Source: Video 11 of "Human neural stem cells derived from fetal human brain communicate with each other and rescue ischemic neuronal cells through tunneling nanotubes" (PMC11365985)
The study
The authors grow non-immortalized human neural stem cells (hNSCs) from fetal brain, alone or with neuron-like differentiated SH-SY5Y human neuroblastoma cells, and ask how the cells communicate, including whether thin membrane bridges called tunneling nanotubes (TNTs) play a part after an ischemia-like insult.

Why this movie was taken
It belongs to the direct-contact co-cultures of healthy hNSCs with SH-SY5Y cells that had 24 h of oxygen-glucose deprivation (0.2% O2, no glucose or serum) and were then returned to normoxia. Red: MitoTracker, a membrane-potential-dependent mitochondrial dye loaded into the hNSCs before mixing (Deep Red in the legend). Green: DiO, a membrane dye loaded into the SH-SY5Y cells. The file's own caption is only "Video 11"; colours are taken from the figure legend citing it. Single panel, live fluorescence at 37 °C. The printed clock runs 00:00 to 10:50, read as min:s, about 5 s per frame (methods: 5–7 s). No scale bar.

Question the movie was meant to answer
How do the hNSC-labelled mitochondria behave over time, and where are they relative to the two cell types and any thin connections between them?

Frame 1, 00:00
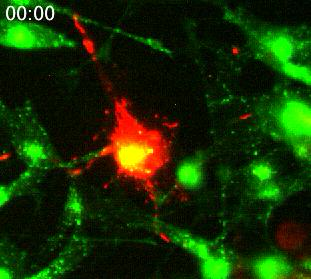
The film shows a possible mitochondrial donor among injured neighbours. One healthy hNSC, its mitochondria loaded with MitoTracker, sits among DiO-labelled SH-SY5Y cells that are recovering from oxygen-glucose deprivation. Mitochondria normally travel along microtubules on kinesin and dynein and pause where ATP or calcium buffering is needed. In other co-cultures, actin-based TNTs also carry them between cells, sometimes into stressed ones. The movie can test whether these mitochondria move, and along which paths.

At the start, the hNSC has a dense perinuclear mitochondrial mass and sends mitochondria into several tapering processes. One process carries elongated mitochondria up to a thin DiO-labelled neurite, another runs alongside a DiO-labelled process, and a third, beaded one reaches toward an SH-SY5Y extension, with a rod-shaped mitochondrion near the contact. The dye retained at loading suggests the mitochondria were polarized then.

A few separate rods and dots lie well away from the soma, including a short rod in the faint, DiO-speckled periphery of a large SH-SY5Y cell. They could be already transferred, or lie in thin hNSC processes that neither dye reveals. DiO overlapping the hNSC soma may be acquired membrane, an overlying SH-SY5Y cell or signal bleed-through. One frame cannot establish transfer, or that any bridge is an open-ended TNT.

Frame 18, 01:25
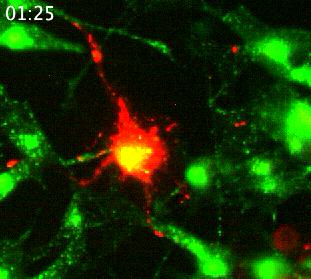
The hNSC is shifting mitochondria over short distances along its processes while the processes flex, but none visibly crosses into an SH-SY5Y cell. In the long upper process, the mitochondrial cluster slides somaward until about 01:15. From about 00:40 this opens a gap behind a distal rod that was already at the DiO-labelled neurite. The rod edges outward along the neurite until about 01:05, then partly back, while small mitochondria become visible along the formerly faint stretch near the soma. Phase contrast of the same field shows the process still reaching the neurite, so the mitochondria are moving inside it. Opposing kinesin and dynein pulls would fit, though movement of the process itself contributes.

On the side facing the DiO-labelled process, the hNSC branch bows away, separating two strands that had run together; by 01:10 a faint MitoTracker thread continues past its bend. Small mitochondria now lie along the DiO-labelled strand near the hNSC, either inside it or in a thin hNSC process pressed against it.

The rod at the lower SH-SY5Y contact creeps slightly toward the hNSC. At 01:10, a faint MitoTracker thread briefly links the hNSC to the mitochondria beside the round SH-SY5Y cell, suggesting that some apparently isolated mitochondria occupy fine hNSC processes. The rod in the large SH-SY5Y periphery changes shape and appears as linked segments, insufficient to establish fission.

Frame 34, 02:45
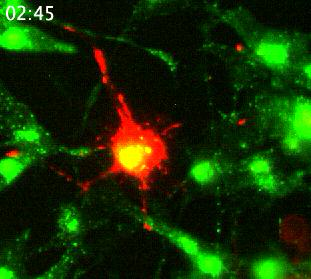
The hNSC is redistributing mitochondria within its branches, with a net pull toward the soma in one and outward spread in another. In the upper process, the thick cluster barely moves until about 02:05, then stretches and slides somaward. Its distal rod stays at the DiO-labelled neurite, so the gap between them widens. Pause-then-run movement fits dynein-driven transport with the rod docked, though process tension could contribute.

In the bowed branch, mitochondria now trace a clearer beaded line beyond the bend toward the SH-SY5Y cells, without visible entry. The neighbouring DiO-labelled strand draws its tip away from the hNSC, leaving a gap, and MitoTracker along it weakens. In phase contrast of the same field the tip is a withdrawn swelling with a fine strand still running to the hNSC, so retraction explains the gap better than loss of focus. The strand shows no sustained delivery.

The lower rod and the SH-SY5Y tip it touches shift together toward the hNSC, suggesting adhesion. Mitochondria beside the round cell fade, through defocus or depolarization. The segmented peripheral rod looks single again, weakening a fission reading.

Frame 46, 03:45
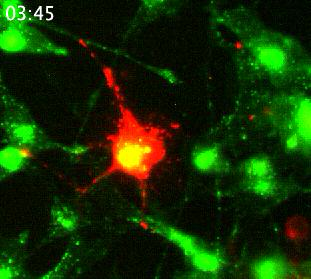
The hNSC draws its mitochondrial cluster toward the soma while the SH-SY5Y neurite at the process tip sweeps the same way. The cluster moves somaward and shortens, while the strands at the process base merge into the perinuclear mass, leaving small mitochondria behind the cluster. After about 03:25 the distal rod also moves back with the neurite. The neurite shifts along its whole length, including its free tip beyond the contact, rather than kinking at the rod. Its own sideways movement may therefore carry the rod as much as any pull from the hNSC, and dynein transport past a docked rod is not the only reading.

In the bowed branch, faint beads now line up with a rod beside the paired SH-SY5Y cells. This rod creeps toward the hNSC while overlapping DiO, so it may lie in a thin hNSC process crossing those cells rather than inside them. At the soma's opposite edge, a mitochondrial thread becomes a short rod and dots, through fission or partial defocus.

The peripheral rod creeps toward the large SH-SY5Y soma and stretches at 03:40. By 03:45 it is replaced by a sharp dot and a blurred patch nearer that soma, so the mitochondrion may have divided or been pulled out while part of it rose out of focus. It is the best candidate for mitochondria moving inside a recipient, but its entry was never seen.

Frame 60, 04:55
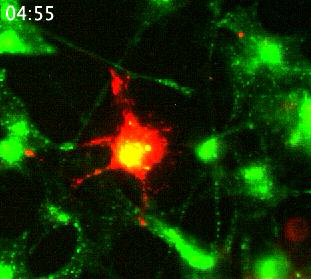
The hNSC pulls one contact in while sending mitochondria out toward another. The cluster in its upper process stays drawn in, and the SH-SY5Y neurite sweeps on, bowing slightly, until it lies against the cluster's tip. The distal rod slides back along a fine MitoTracker-positive strand and is continuous with the cluster by 04:40, so it has probably rejoined it. Small mitochondria also appear on the cluster's other side and reach the neurite. This fits an adhesive contact, with no visible delivery.

Facing the receding DiO-labelled tip, short stubs extend from about 04:30 into a mitochondria-filled process that nearly bridges the gap. Speed and direction suggest kinesin-driven entry into an existing process.

A nearly continuous MitoTracker thread links the bowed branch to the rod beside the paired cells at 03:55, then fades by 04:45 while the rod stays. This strengthens the thin-hNSC-process reading.

The dot and patch left by the peripheral rod both blur, and by 04:35 form one diffuse patch that drifts to the margin of the large SH-SY5Y soma. Movement up over, or into, that thicker part of the cell would fit, and depth cannot be read. A separate MitoTracker dot, near the edge of a neighbouring SH-SY5Y cell since 00:00, moves with that cell's shifting margin, so whole-cell movement may carry it.

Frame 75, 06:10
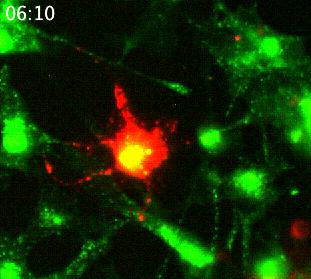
The hNSC withdraws mitochondria from its upper contact just as a second SH-SY5Y neurite lets go there, and it places mitochondria against other cells. This dimly DiO-labelled neurite, which had crossed the hNSC process beside the cluster, rounds into a bulb by 05:50 and retracts past the crossing by 06:05. The cluster stays at the first neurite until about 05:45, then slides somaward and opens a gap, while that neurite hardly moves. In phase contrast of the same field a thin strand still spans the gap, so mitochondria have left a process that remains attached. Released tension could have started the slide, though the two events may only coincide.

From about 05:20, small MitoTracker spots appear along the first neurite, toward its SH-SY5Y soma. They are new transfer candidates, but their crossing is not seen, and the thin strand reaching the neurite could hold them.

Toward the other DiO-labelled process, beads spread across the gap by 05:30, then remain there as the hNSC's filled stub shortens. Microtubule transport in a thin bridge would fit. On the opposite side, a small mitochondrion edges toward the round SH-SY5Y cell without reaching it.

The rod beside the paired cells moves off their DiO signal toward the hNSC, and a curved beaded thread nearly joins it to the bowed branch. This strongly favors a thin hNSC process over transfer there.

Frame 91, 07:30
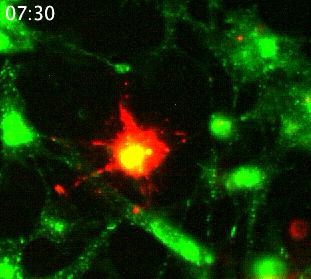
An SH-SY5Y neurite retracts as far as its contact with the hNSC, while hNSC mitochondria probe other contacts. The upper cluster keeps sliding somaward, but phase contrast of the same field shows thin hNSC strands still reaching the neurite. After about 07:05 the neurite rapidly withdraws its free end, nearly one hNSC soma width in about 20 s. It rounds into a bulb that stops where the strands meet it, probably through actomyosin pulling or adhesion lost beyond that contact.

The small MitoTracker spots on that neurite, noted as transfer candidates, fade or shift toward the hNSC. By 07:30 spots line up between the hNSC process and the bulb, with none visible along the neurite, so a fine hNSC extension now seems likelier than transfer.

A mitochondrion reaches the round SH-SY5Y cell's edge at about 06:15, then backs away by 06:40, showing bidirectional movement without sustained entry. At 07:30 a MitoTracker-positive body appears over the middle of that cell. Its arrival is not seen, and overlap alone does not show entry. On the opposite side, a bead moves outward onto the DiO-labelled process and ends well separated from the hNSC stub. It is a stronger candidate, though an overlying, unlabelled hNSC filament could carry it.

The bowed branch straightens as its rod swings closer, supporting one shared hNSC process. The lower rod still follows its SH-SY5Y tip.

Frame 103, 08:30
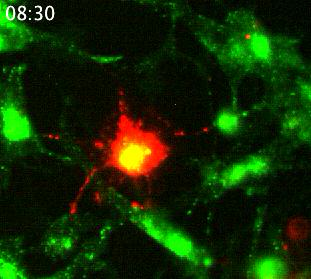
The hNSC's connection with the round SH-SY5Y cell carries a mitochondrion back toward the donor. The MitoTracker-positive body over that cell moves from near its centre to the edge facing the hNSC by 07:50 and emerges by 08:00, after about 25 s of overlap. After stretching at about 08:20, it sits clear of the cell in line with other hNSC mitochondria. Retrograde, probably dynein-driven transport along a fine process or TNT would fit. Overlap cannot tell whether it had been inside the cell or in a filament crossing it.

The bowed branch and the rod beyond it become one continuous, straightening hNSC process by about 08:00. The rod lies at its tip, so it was not delivered. The beads toward the opposite SH-SY5Y cell now lie off its shifted DiO-labelled strand, weakening my stronger candidate for transfer.

The retracted neurite's bulb flattens away from the hNSC. The blurred mitochondria at the large cell's soma margin leave the field by about 07:45. In the neighbouring SH-SY5Y cell, the MitoTracker dot moves closer to the bright soma, consistent with residence there, though the soma moves too.

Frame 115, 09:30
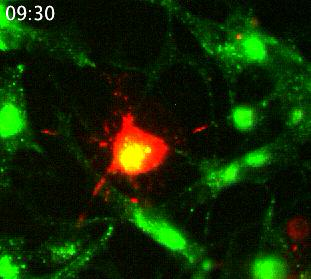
The hNSC is sending mitochondria back and forth along its link to the round SH-SY5Y cell, without visible delivery. They stretch into a thread up to that cell's edge by 08:40, gather on the hNSC side by 09:00, with faint dots ahead, then a rod appears farther out by 09:10. The rod stalls while the cell moves away, widening the gap. Reversals within seconds suggest microtubule motors in a thin filament. DiO specks in the gap lie where a thin SH-SY5Y neurite crosses it, so the hNSC filament may be touching that neurite rather than the round cell.

The bowed branch's continuous mitochondrial line separates between 09:20 and 09:30, its near part close to the soma and its tip dim beside a fine DiO-labelled strand, through breakage, fission or focus change. The upper process thins to scattered spots as the neurite tip retreats further.

On the opposite side, beads become a rod, still off the receding DiO strand. The dot in the neighbouring SH-SY5Y cell shifts the same way as its soma, so carriage with the cell fits as well as active transport.

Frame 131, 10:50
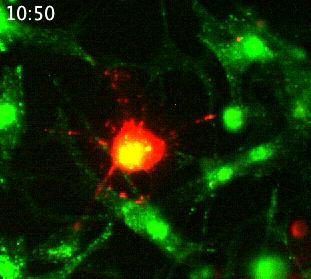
The hNSC ends the film with mitochondria at several SH-SY5Y contacts but no visible handover. The elongated SH-SY5Y cell below it advances and spreads toward the hNSC. A MitoTracker thread briefly spans the gap at 09:55, and the former single rod gives way to several mitochondria along the SH-SY5Y cell's near edge. They suggest transport through a thin hNSC process or bridge, though the approaching cell narrows the gap too. A DiO-labelled strand also crosses there from about 09:45. In phase contrast of the same field it lines up with a long neurite skirting the hNSC soma, so it need not be a bridge between these two cells.

The upper side of the hNSC spreads a fan of small mitochondria outward toward the retreated neurite tip, most numerous at about 10:00, then fewer. After 10:35 the soma rounds up as its upper projection withdraws, while some spots persist farther out.

The round cell moves in by 09:55; the facing mitochondria then advance slightly onto the thin neurite in front of it but stop short of the cell. Opposite, the rod returns toward the hNSC, leaving a dot behind, so I now favour an hNSC filament over transfer there.

The bowed branch's mitochondrial line rejoins at 09:45 and later gaps again, making my breakage reading unlikely. The neighbouring cell's dot stays near its soma, origin unseen. Overall, the film supports motile mitochondria in contacting processes; transfer and open TNTs remain unproven.

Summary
Mitochondria from one healthy hNSC occupy thin processes touching or approaching SH-SY5Y cells recovering from oxygen-glucose deprivation. Their displacement combines transport, probably microtubule-based, with movement of the processes themselves. The upper process held a mitochondrial cluster and a distal rod at an SH-SY5Y neurite (00:00). The cluster slid somaward in steps (from 00:40 and 02:05), the neurite swept the same way, and the cluster withdrew for good from 05:45, as a second neurite let go at the same crossing. A bowed branch revealed more of its mitochondria, and by 08:00 a rod once overlapping two SH-SY5Y cells proved to lie at its tip. Beads spread toward the cell on that same side (05:30–07:30), but a rod partly returned (by 10:50). Mitochondria moved both ways beside the round SH-SY5Y cell (06:15–09:10), one overlapping it for about 25 s. By 10:50 several lined the near edge of the advancing elongated cell. Two other labelled objects stayed apart from the hNSC: a rod that blurred and drifted to a large SH-SY5Y soma (03:45–07:40), and a dot in a neighbouring SH-SY5Y cell that persists.

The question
The movie answers partly. The hNSC's labelled mitochondria are clearly dynamic: most stay around its nucleus, while others shift, stretch, spread and return in thin processes at or near SH-SY5Y cells (02:45, 06:10, 08:30, 10:50). Phase contrast of the same field (Videos 12 and 13) shows the upper hNSC process still joined to the neurite after its mitochondria had left, so an empty gap in MitoTracker is not a broken contact. Toward the round cell any membrane strand is faint and intermittent, and a thin neurite crosses that path. No mitochondrion is seen leaving the hNSC and staying inside an SH-SY5Y cell. The rod and the dot are the best recipient candidates, but both were present at 00:00. In other co-cultures MitoTracker dyes, Deep Red included, reached neurons without the mitochondria (PMC13030966), so label in a recipient is weak evidence by itself. The view shows neither depth nor actin, so open TNTs and transfer remain unproven.

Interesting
1. The hNSC soma keeps a compact DiO-positive region throughout while its neighbours move. It is about as wide as the round SH-SY5Y cell and matches one smooth, rounded lobe in phase contrast. It could be an SH-SY5Y body or its membrane taken up by, or lying on, the hNSC; bleed-through from dense dye is possible. Confidence is low to moderate. Single-dye controls, z-stacks and a lysosome marker would test it.

2. The second neurite retracts at 05:45–06:05 as the hNSC cluster slides off, and the first later retracts its tip to a bulb that stops at the hNSC strands (07:05–07:25). The contact may act as an adhesive anchor. I am confident of the timing, less so of the cause: the first neurite had swept sideways along its whole length and did not spring back when the cluster left. Laser cutting, N-cadherin blockade or myosin inhibition would test it.

3. The elongated and round SH-SY5Y bodies each move about 1.4 hNSC soma widths, and others 0.5–1. If that soma is 15–20 µm across, the fastest would exceed 100 µm per hour, probably far beyond usual neuroblastoma migration. Either these cells are unusually motile, or the clock reads hours:minutes, which would undermine my speed-based motor inferences. I lean toward the second but cannot decide. Raw metadata and a scale would settle it.

